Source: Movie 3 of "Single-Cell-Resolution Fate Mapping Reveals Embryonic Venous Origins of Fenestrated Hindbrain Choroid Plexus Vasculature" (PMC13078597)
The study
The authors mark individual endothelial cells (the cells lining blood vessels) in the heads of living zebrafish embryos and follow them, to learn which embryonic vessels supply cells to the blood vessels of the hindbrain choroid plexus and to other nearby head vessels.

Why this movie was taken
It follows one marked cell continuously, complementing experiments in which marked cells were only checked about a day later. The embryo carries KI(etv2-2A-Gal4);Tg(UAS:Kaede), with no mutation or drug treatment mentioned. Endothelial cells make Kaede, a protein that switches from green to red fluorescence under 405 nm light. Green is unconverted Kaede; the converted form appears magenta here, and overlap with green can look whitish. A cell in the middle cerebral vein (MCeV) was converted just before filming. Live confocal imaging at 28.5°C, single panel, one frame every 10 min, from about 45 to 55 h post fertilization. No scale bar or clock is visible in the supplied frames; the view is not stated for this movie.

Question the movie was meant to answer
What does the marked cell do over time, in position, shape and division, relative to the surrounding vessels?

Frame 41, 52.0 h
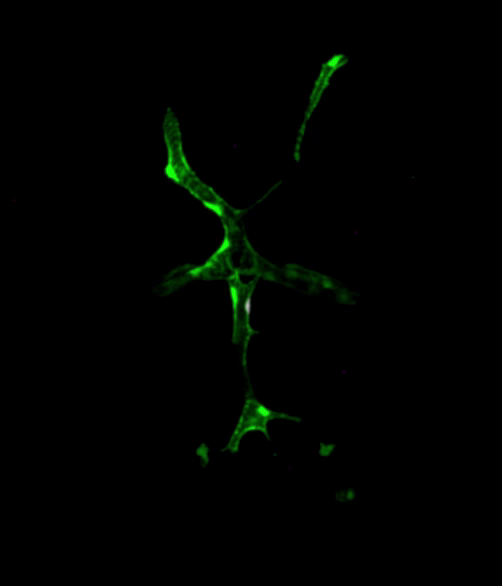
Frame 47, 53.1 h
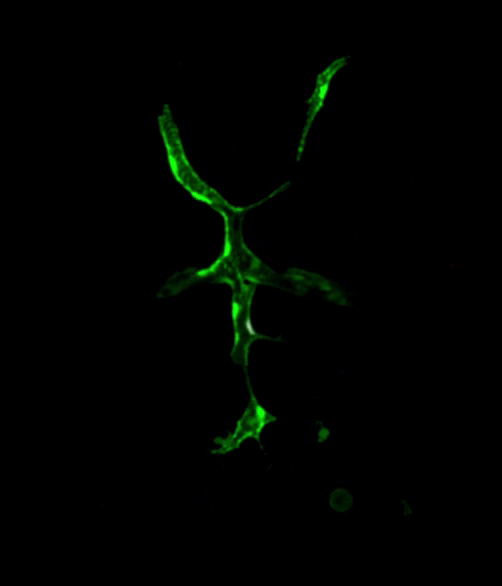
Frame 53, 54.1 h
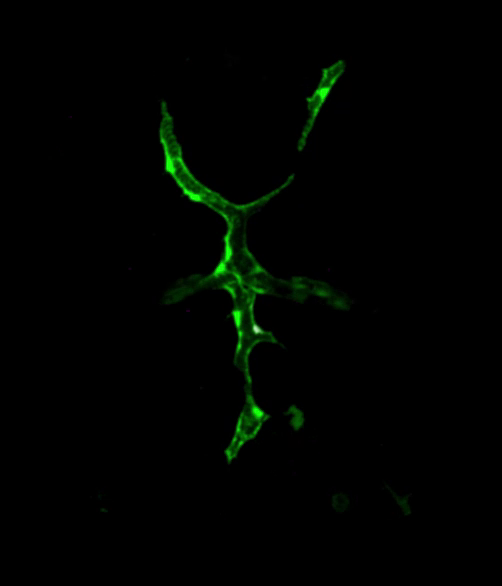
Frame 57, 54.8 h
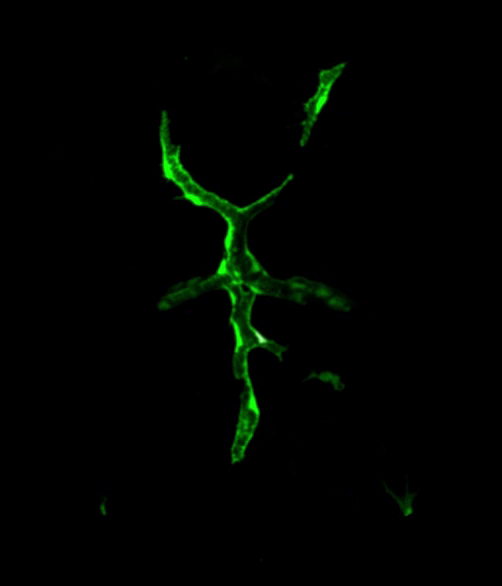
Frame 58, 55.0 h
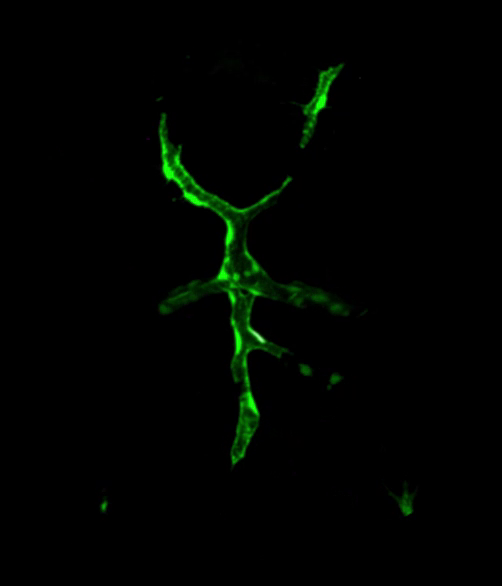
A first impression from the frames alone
A cell that came from the MCeV lines the base of a new side sprout and changes course without visibly dividing. Seen: a side spike appears just ahead of the marked cell at about 52 h and becomes a flared, then blunt-ended sprout. The marked cell's body gathers at its base by 54.1 h and lies along its wall at 55.0 h, remaining single. The sprout shows no clear converted Kaede. Inference: a vein-derived stalk cell may start or supply a second-order branch far behind the leading cell, so cells from one vein could reach more than one vessel. A neighbour could own the tip and the marked cell could be recruited into its base.

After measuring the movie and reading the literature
Marked vein cell settles at a new side-branch
In one zebrafish embryo, a single cell marked in a brain vein moved onto a growing midline vessel and then, without visibly dividing, settled along the base of a new side sprout that is probably the vessel's normal right-hand branch.

Three tests this finding needs cannot be run here: reconversion of the sprout, a membrane or nuclear marker, and following past 55 h. It rests on one marked cell in one embryo.

What is seen holds up. By 51.3 h, slightly earlier than the first reader said, a nub stands on the right wall of the midline vessel ahead of the marked cell. It becomes a spike, then a flared blunt sprout. The cell body waits until about 52.4 h, slides to the sprout base by about 53 h, shifts sideways and turns to 47 degrees along the sprout's upper wall. Drift is too small to produce this. The body stays single and its converted signal never halves.

Whether the sprout belongs to the marked cell stays open, and the measurements disagree. Before the nub, converted signal on that stretch of stalk was two to almost three times that of brightness-matched unmarked structures, so the cell's process probably covered the site. Part of this excess extended further down the stalk, and it was gone from the site at 51.7-52.9 h, when the spike grew. The young sprout carries a slight excess in 9 of 10 frames, but from 53.6 h only 2 of 9 frames do, and the last four fall below control. Dilution of converted Kaede makes the late result weak, though it counts against ownership of the distal sprout.

The simplest identity for the sprout is the right-hand arm of the dorsal longitudinal vein (DLV). Earlier work describes this vein reaching a decision point near 50 h, joining one posterior cerebral vein and extending to its partner, by a secondary branch, with branching around 54 h. The leading arm here points left. The new sprout points right, on the side of a spiky object placed like the posterior cerebral vein tip in Fig. 8R. Fig. 6 shows paired arms at 55 h. Contact is not filmed, and regression remains possible. Nothing shows the cell reaching a different vessel class.

The paper reports no division in 19 converted cells and migration to the DLV, but the passages and figures read do not describe this event; Fig. S4 was unavailable. Movies 1 and 2 end at 48 h. In Movie 1, one of ten tracked cells trails the leader onto the right wall, a partial analogue.

What remains new beyond PMC2528000 is narrow: in one embryo, the spike came first and a vein-derived cell body reached and turned along its base about two hours later.

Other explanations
1. A neighbour makes all or part of the sprout and the marked cell lines its base (about 45%; overlaps with the branch reading above). For: no sprout excess at f50-58, below control at f55-58; site excess gone at f39-46. Against: label on the site before emergence; weak excess in 9 of 10 frames f40-49; late test insensitive.
2. Transient sprout that regresses, cell returning to the DLV wall (about 20%). For: movie ends at 55 h; Fig. 3G. Against: growth to 40.5 px and widening.
3. Ectopic branch to a different vessel (about 7%). No destination seen.
4. Drift, splice or focus artefact (about 2%). Drift 5.6 px, smooth sequence.
5. Hidden division (about 3%). No second body or halving seen; no nuclear marker.

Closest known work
Nearest: PMC2528000 (opened). DLV reaches a decision point at about 50 hpf, fuses with one PCeV, then extends to the symmetric partner. Same vessel, time and two-sided branching; no marked cell is followed. Left as new: the position, turn and timing of one marked cell during branching, n = 1.
PMC4231874 (opened): secondary branch off the DLV fuses with the opposing PCeV; no cell-level account of it. PMC7840183 (opened): DLV branches to begin joining bilateral PCeV around 54 hpf. PMC13078597 (source, opened): fate and absence of division, not this event. PMC4275597 (opened): vein-derived tip cells reverse direction in fin regeneration; different tissue and behaviour. PMC4610218 (opened for DLV and cranial terms, no match). Lenard et al. 2013, cited in a check, not opened.

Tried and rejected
High-gain converted map of the sprout: low signal follows bright green everywhere, so a brightness-matched control replaced it. An earlier draft said f44-54 sprout signal equals control; corrected, since f44-49 is just above its interval and 9 of 10 frames f40-49 are slightly raised. Nub-site signal was first compared only with the distal stalk; a matched test found excess before, but not during, spike growth, and some excess further down the stalk. Apparent split in f7-9 is not division. Drift rejected. No micron scale: no scale bar. Movie 2 viewed.

